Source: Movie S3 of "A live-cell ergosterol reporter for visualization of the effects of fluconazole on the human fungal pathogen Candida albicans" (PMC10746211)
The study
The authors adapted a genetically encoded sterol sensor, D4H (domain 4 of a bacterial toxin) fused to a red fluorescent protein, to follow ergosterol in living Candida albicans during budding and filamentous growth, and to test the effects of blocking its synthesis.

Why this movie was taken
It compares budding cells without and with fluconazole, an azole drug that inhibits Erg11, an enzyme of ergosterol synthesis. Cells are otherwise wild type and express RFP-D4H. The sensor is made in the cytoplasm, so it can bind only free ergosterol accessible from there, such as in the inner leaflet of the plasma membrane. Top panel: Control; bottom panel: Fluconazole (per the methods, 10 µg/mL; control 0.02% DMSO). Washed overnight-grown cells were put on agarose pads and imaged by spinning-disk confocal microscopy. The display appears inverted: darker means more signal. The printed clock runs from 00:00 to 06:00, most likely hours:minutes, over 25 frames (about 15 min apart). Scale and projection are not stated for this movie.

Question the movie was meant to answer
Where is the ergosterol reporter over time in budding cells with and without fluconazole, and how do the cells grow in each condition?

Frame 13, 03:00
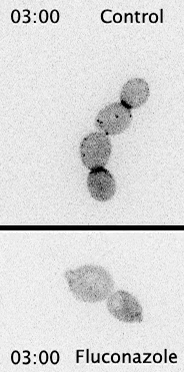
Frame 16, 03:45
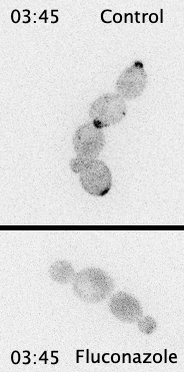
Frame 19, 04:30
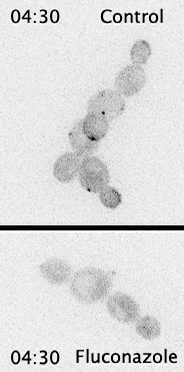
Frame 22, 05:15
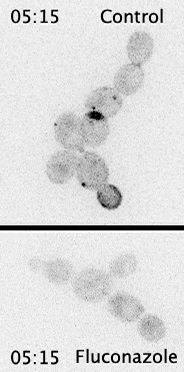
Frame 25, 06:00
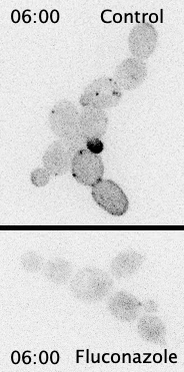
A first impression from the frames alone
Mother and bud appear to trade sensor: the parent dims as a dense cap forms and refills when the cap disperses. Seen in frames: the lowest mother is fairly dense at 04:45-05:00, pale at 05:30-05:45 while its bud carries the largest crescent of the movie, then dense again with a visible rim at 06:00, when the crescent has gone. A second parent is dense at 05:30 and pales through 05:45 and 06:00 as its new bud becomes dense. Established: a soluble protein can cross an open neck quickly. Inference: polarised accessible ergosterol may be a large enough sink to draw down the cytosolic sensor, so diffuse signal in one cell depends on binding in its partner. Cap brightness would then be limited by sensor, and the late refill would suggest the neck is still open at 06:00. Cell tilt through focus is the main alternative.

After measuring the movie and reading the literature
Some mother yeast dim during budding, then rebrighten
In two of five Candida mothers that could be followed through division, a sterol sensor faded while the bud lit up and clearly came back around division, but the movies cannot show that sensor moved between mother and bud.

A trade of sensor between mother and bud is not shown. The test available here, a constant pair total, came out against it: projected pair signal rises 1.7-fold in 75 minutes, and from 05:45 to 06:00 the bud loses 13k units while the mother gains 25k. Maximum projection and a clipped crescent make that test weak. Bleaching, an inert marker and raw stacks are not available.

What is seen is narrower. The lowest control mother fades from 75 at 04:45 to 40 at 05:45 and returns to 59 at 06:00, while her bud gains a bright rim, then a saturated crescent, then an even outline. Her neighbour drifts from 52 to 43 without rebound, so this is not a display step. In Movie S1 one mother falls to 14 by 02:20 and rises to 22-23 from 02:30 as the daughter's crescent disperses, while a neighbour fades as its own bud brightens.

Counted across divisions, this is not the rule: 2 of 5 assessable control mothers rebound clearly. The first mother of S3 fades from 92 to 39 and stays near 42; the top mother gains 7 at most; the original upper mother brightens slowly and falls after the neck patch disperses. The top mother also swings by 10-18 units between frames without a matching cap. The second parent named by the first reader pales only at 06:00. The division near 03:00 cannot be used because the entire panel brightens 3.4-fold in one step.

Timing also limits the cap-as-sink idea. The lowest mother has completed 60% of her fall before the crescent appears, and the first mother fades without a strong cap. A fluconazole mother fades from 139 to 47 beside a brighter bud, then reads 43 and 54, so fading alone needs no cap. At 06:00 the mother's edge rises more than her centre, pointing partly to her own membrane; in S1 both rise alike.

I favour a division-linked redistribution in some cells, at about 45%, with scatter or focus a serious rival. Cause and an open neck are untested.

The paper describes bud-tip and division-site enrichment and loss of puncta, not the diffuse mother signal. Fig 1A pictures pale mothers and a slightly darker one from 2:30, apparently the S1 sequence; Fig 2B skips the pale frames. D4H enrichment in buds and necks is known in baker's yeast. The refill is what remains unreported in the papers I opened, and it is modest.

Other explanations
1. Strict sensor trade, cap as sink (about 12%). For: reciprocal timing in S1 R and S3 lowest mother. Against: 3 of 5 mothers lack it; total up 1.7-fold; cap follows most of the dimming; about half of the gain is matched, with saturation hiding some cap.
2. Mother's own membrane or accessible sterol changes at division, no exchange (about 18%). For: rim rises more than centre at 06:00. Against: in S1 rim (13.5 to 23) and centre (14 to 22) rise alike.
3. Focus, tilt, projection and frame-to-frame scatter (about 25%). For: top mother swings 10-18 units between frames; the 02:45-03:00 jump; sharper rim at 06:00. Against: neighbours do not rebound in frame 25; S1 rise persists over three further frames; maximum projection (10.4 um deep in Fig 1A; depth not stated for S3).
4. Dilution and bleaching: enough for dimming alone. Fluconazole mother falls 139 to 47 (frames 4-13) beside a brighter bud; it then reads 43 and 54, a small late rise I cannot call a rebound. Cannot produce the S1 or S3 rebound.

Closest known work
Nearest besides the source: PMC12705765 (opened at passages): D4H in growing budding yeast is often enriched in buds and bud necks, and turns cytoplasmic after drug. Same: bud and neck enrichment. Left as new: the mother's dim-and-refill, in 2 of 5 mothers, cause unknown.
PMC10746211 (source, opened in full): same cells, caps and division-site signal; no account of mother signal.
PMC7265315 (opened at passages): fission-yeast D4H moves from cortex to cytosol when sterol synthesis is blocked and returns first to poles and division sites. Same: cortex/cytosol repartition. Differs: drug-driven; D4H cleared at the division site before division.
PMC9797089 (opened at passages): same laboratory and sensor, hyphal tip polarisation ratio; no mother-bud time course in the passages read.
PMC11812570 (opened at passages): a lipid sensor titrating its lipid in mammalian cells; related caveat, opposite partner limiting.
Ten searches found no report of the refill; searches cover titles and abstracts only.

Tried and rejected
Frame-wide brightness change at frame 25: rejected, neighbour and second parent fall as the mother rises. ROI placement: 2 px shifts keep the dip. General claim that mothers refill: rejected by census, 2 of 5. Earlier division as a repeat: rejected, 3.4-fold panel jump. Constant pair total: failed, but weak because of maximum projection and saturation; crude volume-weighted totals also rise. Second parent pale at 05:45: not found. Fluconazole as a clean negative: weakened by its high starting signal and a late reading of 54.

